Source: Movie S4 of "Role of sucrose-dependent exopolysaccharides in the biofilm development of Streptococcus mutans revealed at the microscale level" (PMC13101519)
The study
The authors grow the caries bacterium Streptococcus mutans (ATCC 25175) in flow cells and follow cells, chains and microcolonies under the microscope, to ask how the exopolysaccharides it makes from sucrose affect biofilm development.

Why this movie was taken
Beads were added as position markers in a developing biofilm. Bacteria (apparently wild type; the methods name no mutant here) were mixed with 3 µm fluorescent beads (excitation 540 nm, emission 580 nm), injected into a flow cell and cultured at 37°C for 15 h in BHI medium + 1% sucrose. Single panel: bright-field in grey shows the bacteria, which are unlabelled; the bead fluorescence is overlaid in cyan. Bright-field images were taken every 5 min and Z scans hourly; the interval between the 15 frames here is not stated and no clock is printed. The last frame is apparently the 15 h time point. Whether the focal plane is fixed is not stated. Scale bar 10 µm.

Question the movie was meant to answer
What happens to the beads and to the space near the surface as the bacteria grow, and do the beads change position?

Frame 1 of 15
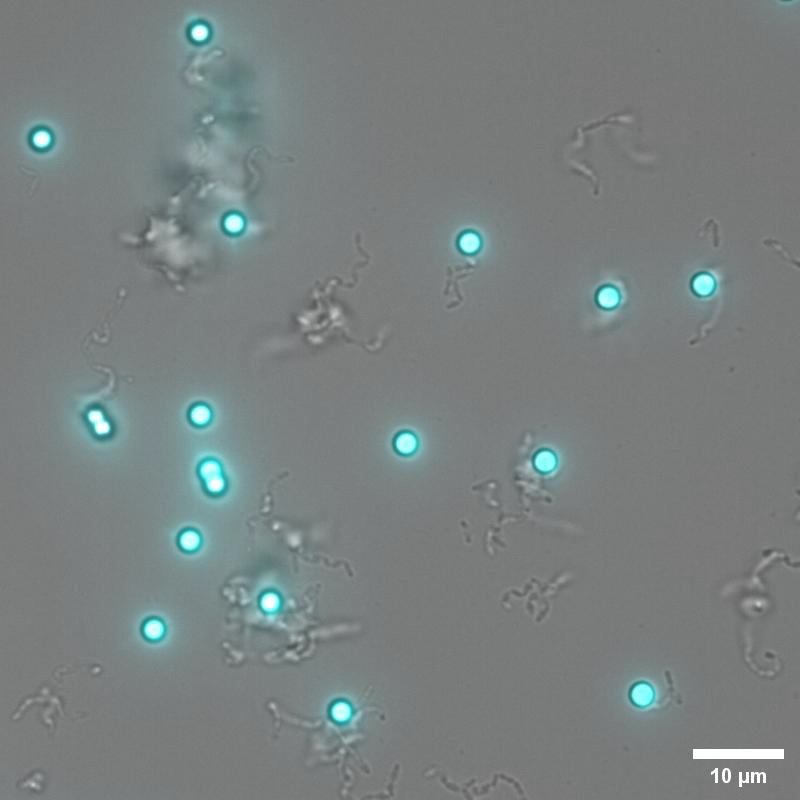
Streptococcus mutans is at an early stage of colonisation here, with short chains and a few small clumps scattered over a mostly bare flow-cell surface. The cocci stay joined after division, so growth lengthens a cell into a winding chain. From other work, its secreted and surface-bound glucosyltransferases split sucrose and link the glucose into glucans. The water-insoluble glucans, together with glucan-binding proteins, stick cells to each other and to surfaces, while sugar fermentation fuels growth and releases acid. The matrix is unlabelled, so its presence has to be inferred from how cells and beads behave.

The beads cannot grow or divide, so any displacement must come from forces around them: pushing by dividing cells, swelling or pulling by matrix, or flow. The experiment asks whether growth buries, lifts or shifts them.

Most beads now sit singly and in focus, probably settled on the surface, and several have no cells beside them. Others touch chains or lie within clumps, although contact alone does not show attachment. Many chains have blurred stretches, so parts of them extend out of the focal plane. The largest aggregate is already three-dimensional, and the diffuse bead signal beside it suggests that it holds beads at another height. Such clumps probably arrived with the inoculum or formed soon after injection.

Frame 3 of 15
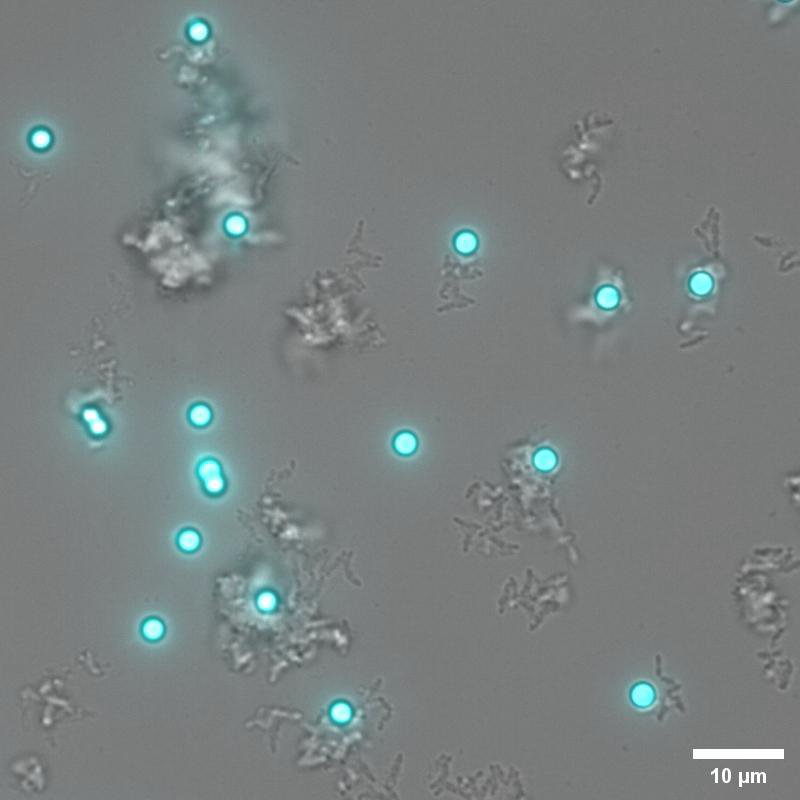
The chains are growing and folding back on themselves, so single winding threads are turning into compact microcolonies. The central clump fills in as its trailing arms shorten and thicken, and two open, partly out-of-focus chains at the far side pull into dense clusters, mostly within the first step. Division alone would lengthen an arm, so something must also bend it and hold the folds together. Probably, growing chains buckle where they are anchored, and glucan glues touching segments side by side, though chain breakage and flow could contribute.

Beads without bacterial neighbours all shift together by about 0.3 µm in the first step, which is stage drift, and otherwise stay put. Measured against them, several beads touching cells move by 0.2–0.4 µm: the beads in the largest aggregate, the lower-left colony and the centre-right colony, and the one above a zigzag chain. These small local moves fit pushing or pulling by growing chains, but the pair at the base of the folding chain and other cell-bound beads barely move. Much of the surface between colonies remains bare.

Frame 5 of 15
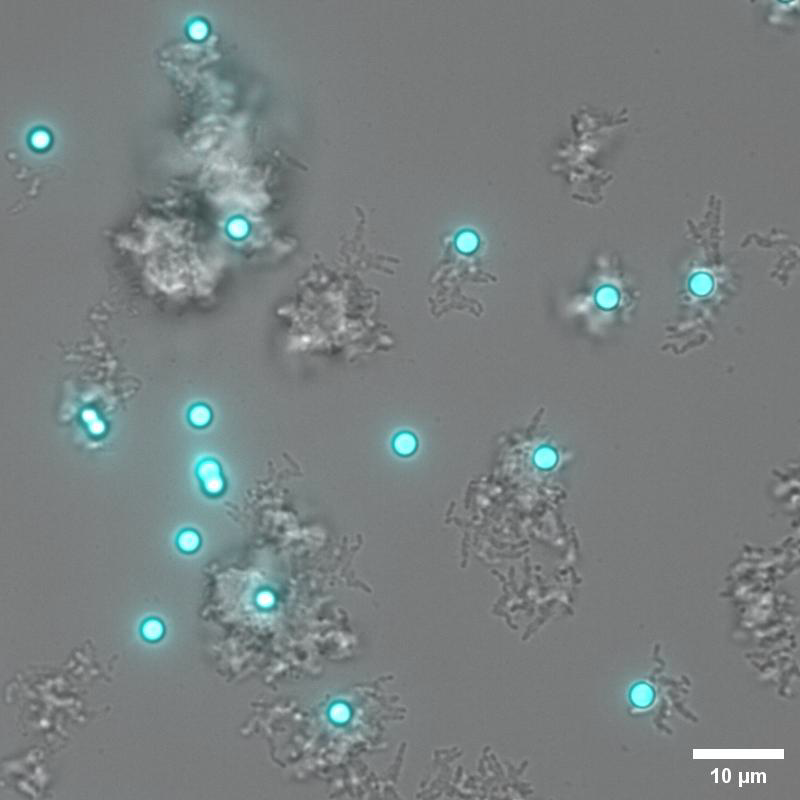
Growth now widens the microcolonies as well as filling them. Chains project from many rims like short fingers, consistent with dividing cells pushing chains into free space while the interior packs. The sparse arms around the lowest bead-bearing colony multiply and thicken toward a mat, mainly in the second step, though bare gaps remain between them. Below the bead in the centre-right colony, spreading chains close the gap to a neighbouring colony, so two separate colonies now touch. Glucan probably holds such contacts together, but the matrix remains unseen.

The bead inside the largest aggregate moves about half a micrometre, away from the mass beside and above it, as that mass expands and more of its cells become resolvable. Local pushing by growth fits best. The bead pair and the beads in the two lower colonies shift by only a few tenths of a micrometre at most, while isolated beads stay essentially fixed. Every bead seen in focus remains in focus, so there is no clear sign of lifting yet, and bare surface persists around the isolated beads.

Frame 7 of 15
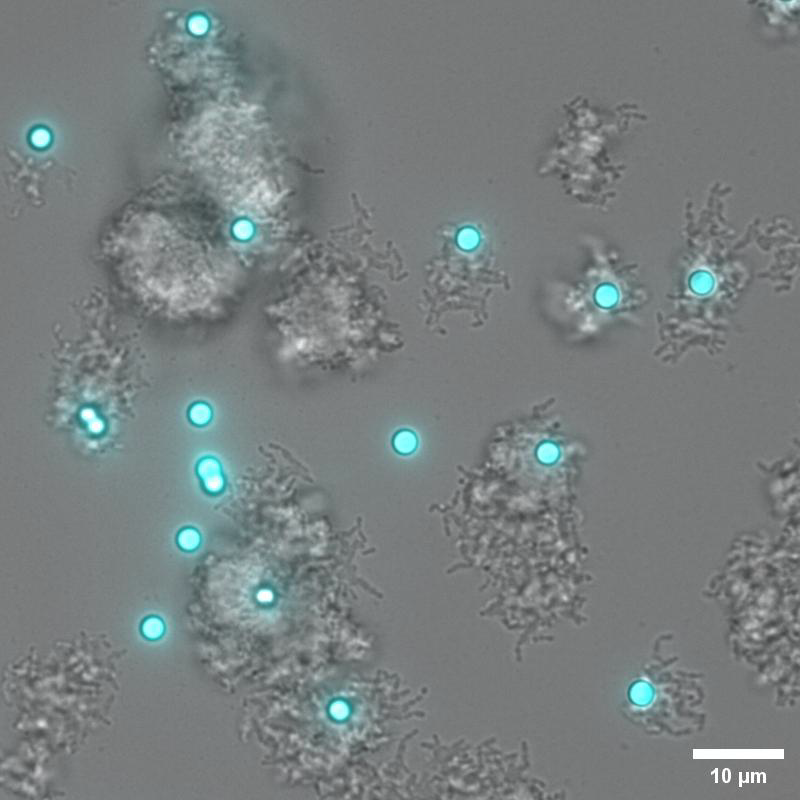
The colonies are now large enough to run into one another, and growth is closing the bare lanes between them. The two lower bead-bearing colonies join along their facing edges, the largest aggregate meets its right-hand neighbour, and the centre-right colony fills its internal gap into one continuous mat.

The left lobe of the largest aggregate swells steadily and loses its ragged outline, becoming a rounded mound. Cells dividing throughout a glucan-bound mass would probably produce this shape, because cohesion holds chains in as the interior expands. Thinner colonies still bristle with free chain ends.

The bead beside that lobe moves another 0.6–0.7 µm away from it, the bead at the aggregate's tip moves about half a micrometre outward, and the centre-right bead moves about 0.4 µm toward its colony's outer edge, all supporting local pushing. Isolated beads share only a uniform drift of about 0.3 µm. The bead in the lower-left colony shows a smaller, distorted bright core, perhaps from a small height change or overlying cells, so lifting remains unproven.

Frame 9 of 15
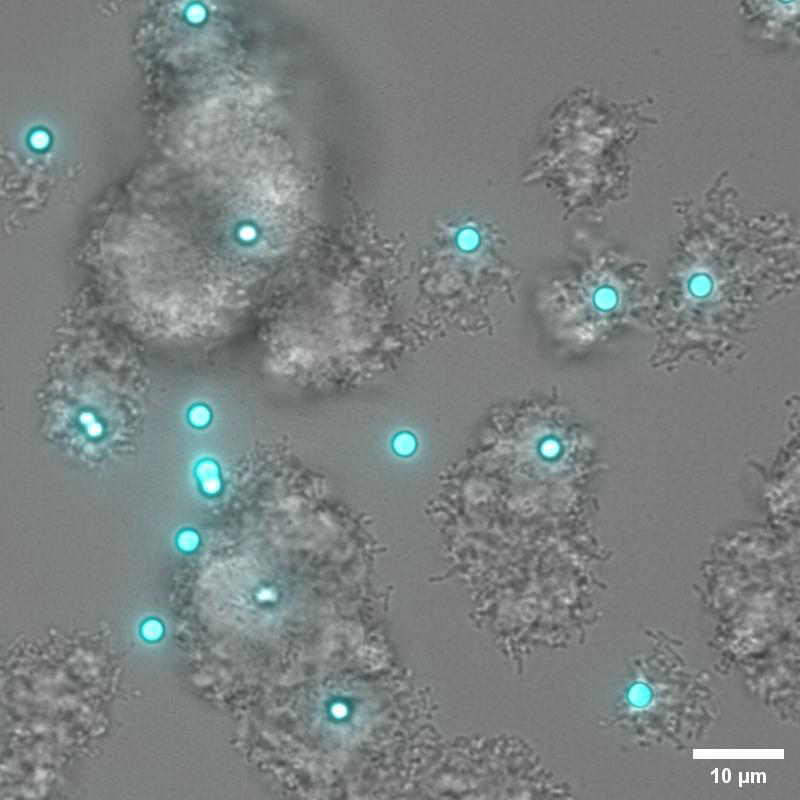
The biofilm is now growing upward as well as outward, and colonies are fusing. The largest aggregate's two lobes merge as the cleft between them fills, and its rim reaches the bead-pair colony below. The two bead-bearing colonies at the right also make contact. Fine chains blur inside the aggregate and a broad shadow surrounds it, consistent with a thickening, probably overhanging mound of cells and glucan.

The bead at the aggregate's tip moves about 1.5 µm outward, mostly in the second step, as the mass behind it expands. The bead between the lobes shifts about half a micrometre and the centre-right bead almost 1 µm. Both also gain a smaller, brighter core with a dark ring, and the bead in the lower-left colony, already distorted, dims further. Most isolated beads look unchanged and share only slight drift. A whole-field focus change therefore fits poorly, which strengthens the case for lifting, although overlying biomass could distort the bead image. The lower colony reaches a bead on its flank without displacing it, so that bead is probably held to the surface.

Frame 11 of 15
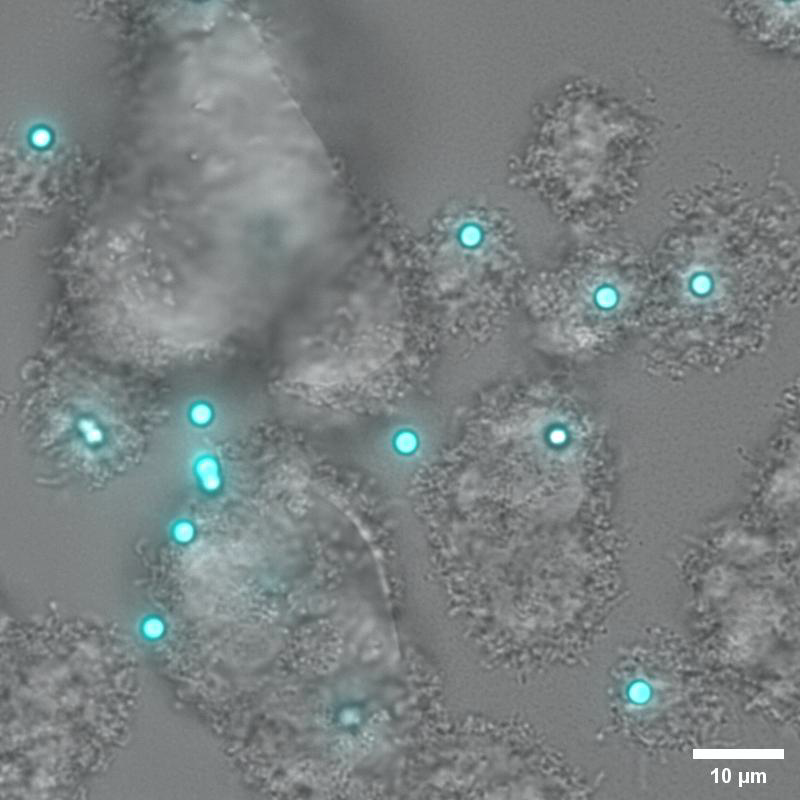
The thick microcolonies are now carrying their embedded beads out of the focal plane, probably upward. The bead between the largest aggregate's lobes and the one in the lower-left colony blur in the first step and nearly vanish in the second, when the bead in the colony below them blurs too. Isolated beads stay sharp, ruling out a whole-field focus change, though scattering by overlying cells may add blur.

Beneath the mounds, the largest aggregate's centre loses its cell texture, and smooth, sharp boundaries appear along its right side and inside the lower colony. Possibly growth, held together by glucan, buckles the base off the glass, leaving a cell-poor space filled with fluid or matrix; the unlabelled matrix cannot tell us which.

The centre-right bead moves over 1 µm outward but stays visible. The upper bead on the lower colony's flank shifts about 1 µm, so any surface hold I suggested there has limits; the next one along barely moves.

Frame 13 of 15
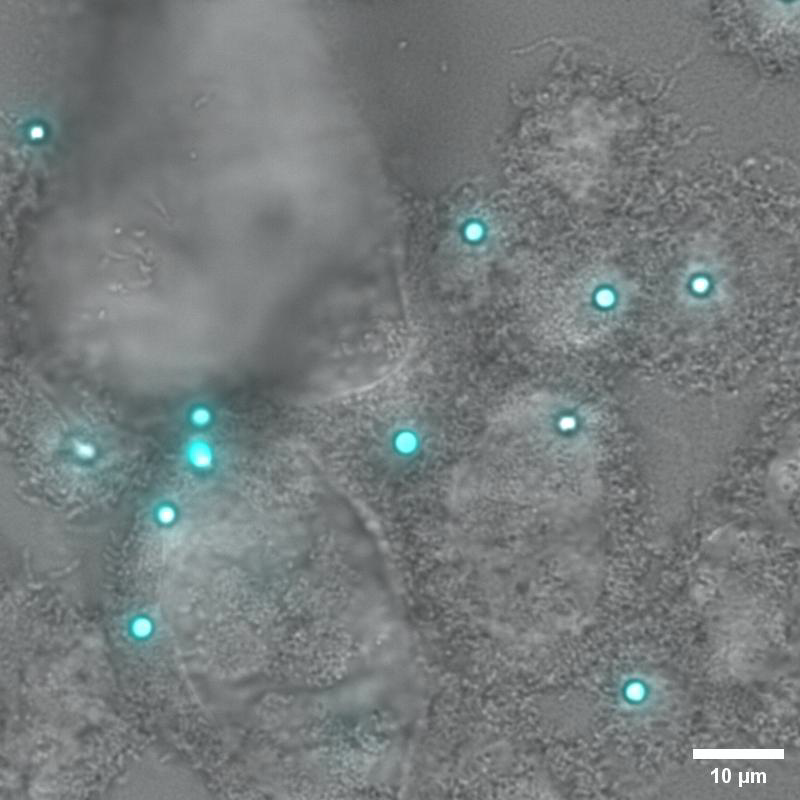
The biofilm now spreads across the remaining surface while the mounds hollow out at their base. Cells fill most lanes between the right-hand colonies, mainly in the second step, and long chains extend from the upper colony's rim. Under the largest aggregate, the cell-poor region widens to a sharp outer rim, and a second smooth boundary appears on the lower colony's other flank. A few curled chains and specks remain sharp and nearly fixed there, as if left on the glass when the mass above peeled away. This supports detachment of the base, probably by growth of a cohesive, glucan-bound layer, though matrix could fill the gap.

Beads along the lower colony's expanding flank move 1–3 µm outward, and the pair beside the largest aggregate moves about 2 µm away from it while blurring. Several other beads develop smaller cores, consistent with slight lifting. The bead between colonies is surrounded by cells yet stays fixed and unchanged, so it is probably still on the glass.

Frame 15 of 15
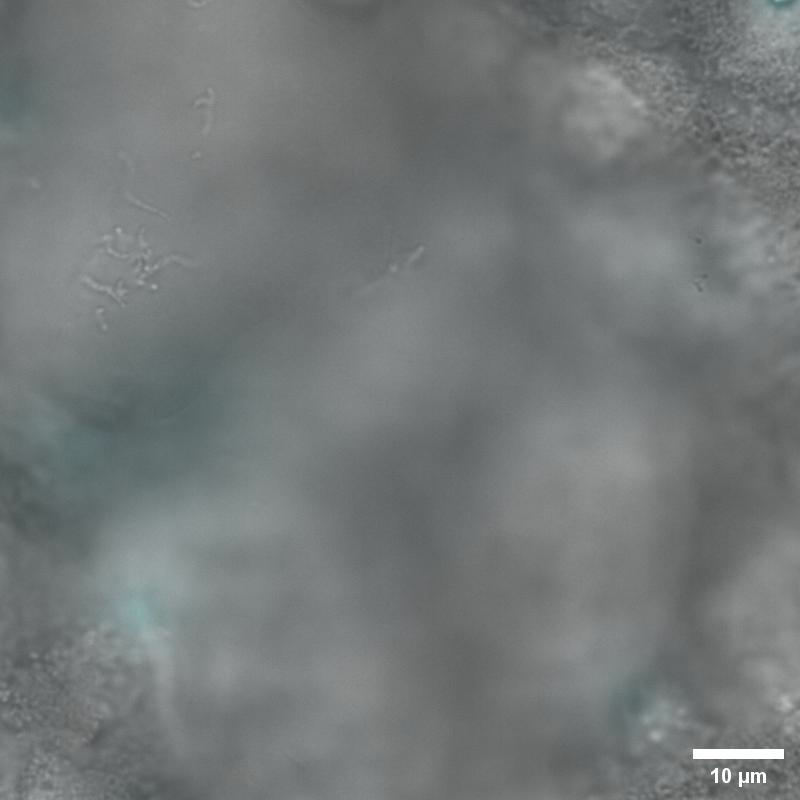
The biofilm's base now separates from the surface across most of the field, as local hollows give way to one broad, cell-poor space. In the first step the lower colony's base loses cell detail along one side, and the bead pair and the beads on that colony's flank dim and blur. In the second, intervening mats and nearly all beads leave focus, some persisting only as diffuse glows. Chains left beneath the largest aggregate stay sharp in place, so this is lifting and not focus loss. A Z scan of this field at the same end point (Movie S5) agrees: these chains focus together near the start of the scan, and the vanished beads focus at successive planes on the biofilm side, so they were carried up and not shed.

Probably, growth stress and glucan cohesion make the layer buckle and peel as a sheet once adhesion fails, as shown for *Pseudomonas aeruginosa* biofilms (PMC9208754); flow could help. The remaining chains look longer and more numerous, suggesting growth within the gap, though further uncovering could contribute. Cells at two opposite corners remain resolvable, so detachment is incomplete. The bead between colonies stays in place but dims, then vanishes, and the scan finds it far from the glass plane, so any surface hold was temporary. The space is probably largely fluid, since single cells jiggle freely in such a region elsewhere (Movie S7), but unlabelled matrix here is not excluded.

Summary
*Streptococcus mutans* cells stay joined after division, so growth lengthens and folds chains into colonies. From other work, glucans made from sucrose stick cells to each other and to surfaces; here the matrix is unlabelled. The frame interval is unstated, so only the end, apparently 15 h, can be timed. Early on (frames 1–5), scattered chains and clumps become compact microcolonies while isolated beads stay fixed. In frames 7–9 colonies fuse, the largest becomes a rounded mound, and nearby beads shift outward by about 0.5–1.5 µm. By frame 11, beads inside the thickest colonies blur or nearly vanish while isolated beads remain sharp, and smooth-edged, cell-poor regions appear beneath the mounds. These widen by frame 13 as cells fill the remaining lanes. By frame 15 most of the layer and nearly all beads have left focus, leaving some sharp chains. An end-point Z scan (Movie S5) finds the beads again above those chains. Growth stress in a cohesive layer probably peels its base off the glass, possibly helped by flow.

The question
Largely answered. The beads do change position. Those in or beside growing colonies move outward by about 0.5–3 µm (frames 7–13), then embedded beads lose focus, first in the thickest colonies (frame 11) and nearly everywhere by frame 15. Beads without bacterial neighbours barely move until the biofilm reaches them. Near the surface, a cell-poor space opens under individual mounds and merges across most of the field (frames 11–15). Sharp isolated beads in frame 11 and sharp residual chains in frame 15 favour real lifting over refocusing, and Movie S5 settles the direction: the chains on the glass focus together, while the beads focus at successive planes on the biofilm side. Beads in the small right-hand and edge colonies are lowest and those in the largest aggregate among the highest. There is no sign that beads seen late in the movie were shed. Heights in micrometres cannot be given because the scan step is unstated. The space is probably largely fluid, since single cells jiggle freely in such a region elsewhere (Movie S7), but matrix here is not excluded.

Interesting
1. Lifting starts under the largest aggregate and the lower colony and reaches the small right-hand colonies last, and the final bead heights follow much the same order. The bead between colonies is an exception: it stays in focus until late yet ends at the height of embedded beads. Detachment may require a threshold size, stress or age, and neighbouring sheets may be pulled up with it. The order is clear, but the cause is uncertain. Colony volume from hourly Z scans could be compared with lift-off time, with and without sucrose or in *gtf* mutants.

2. Some chains stay on the glass when the mass above leaves, and later look longer and more numerous. They could reseed the surface, or adhere more strongly than their neighbours. Their presence is clear; their growth is only moderately supported, because further uncovering could look the same. Tracking single chains with a viability or growth reporter, at controlled flow, would test this.

3. The largest aggregate becomes smooth and rounded while thinner colonies keep protruding chain ends. Cohesion may overcome chain projection once enough glucan accumulates, although blur from thickness could hide the protrusions. I am moderately confident about the shape and less so about the cause. Labelled glucan with three-dimensional imaging, or glucan-degrading enzymes, could test it.

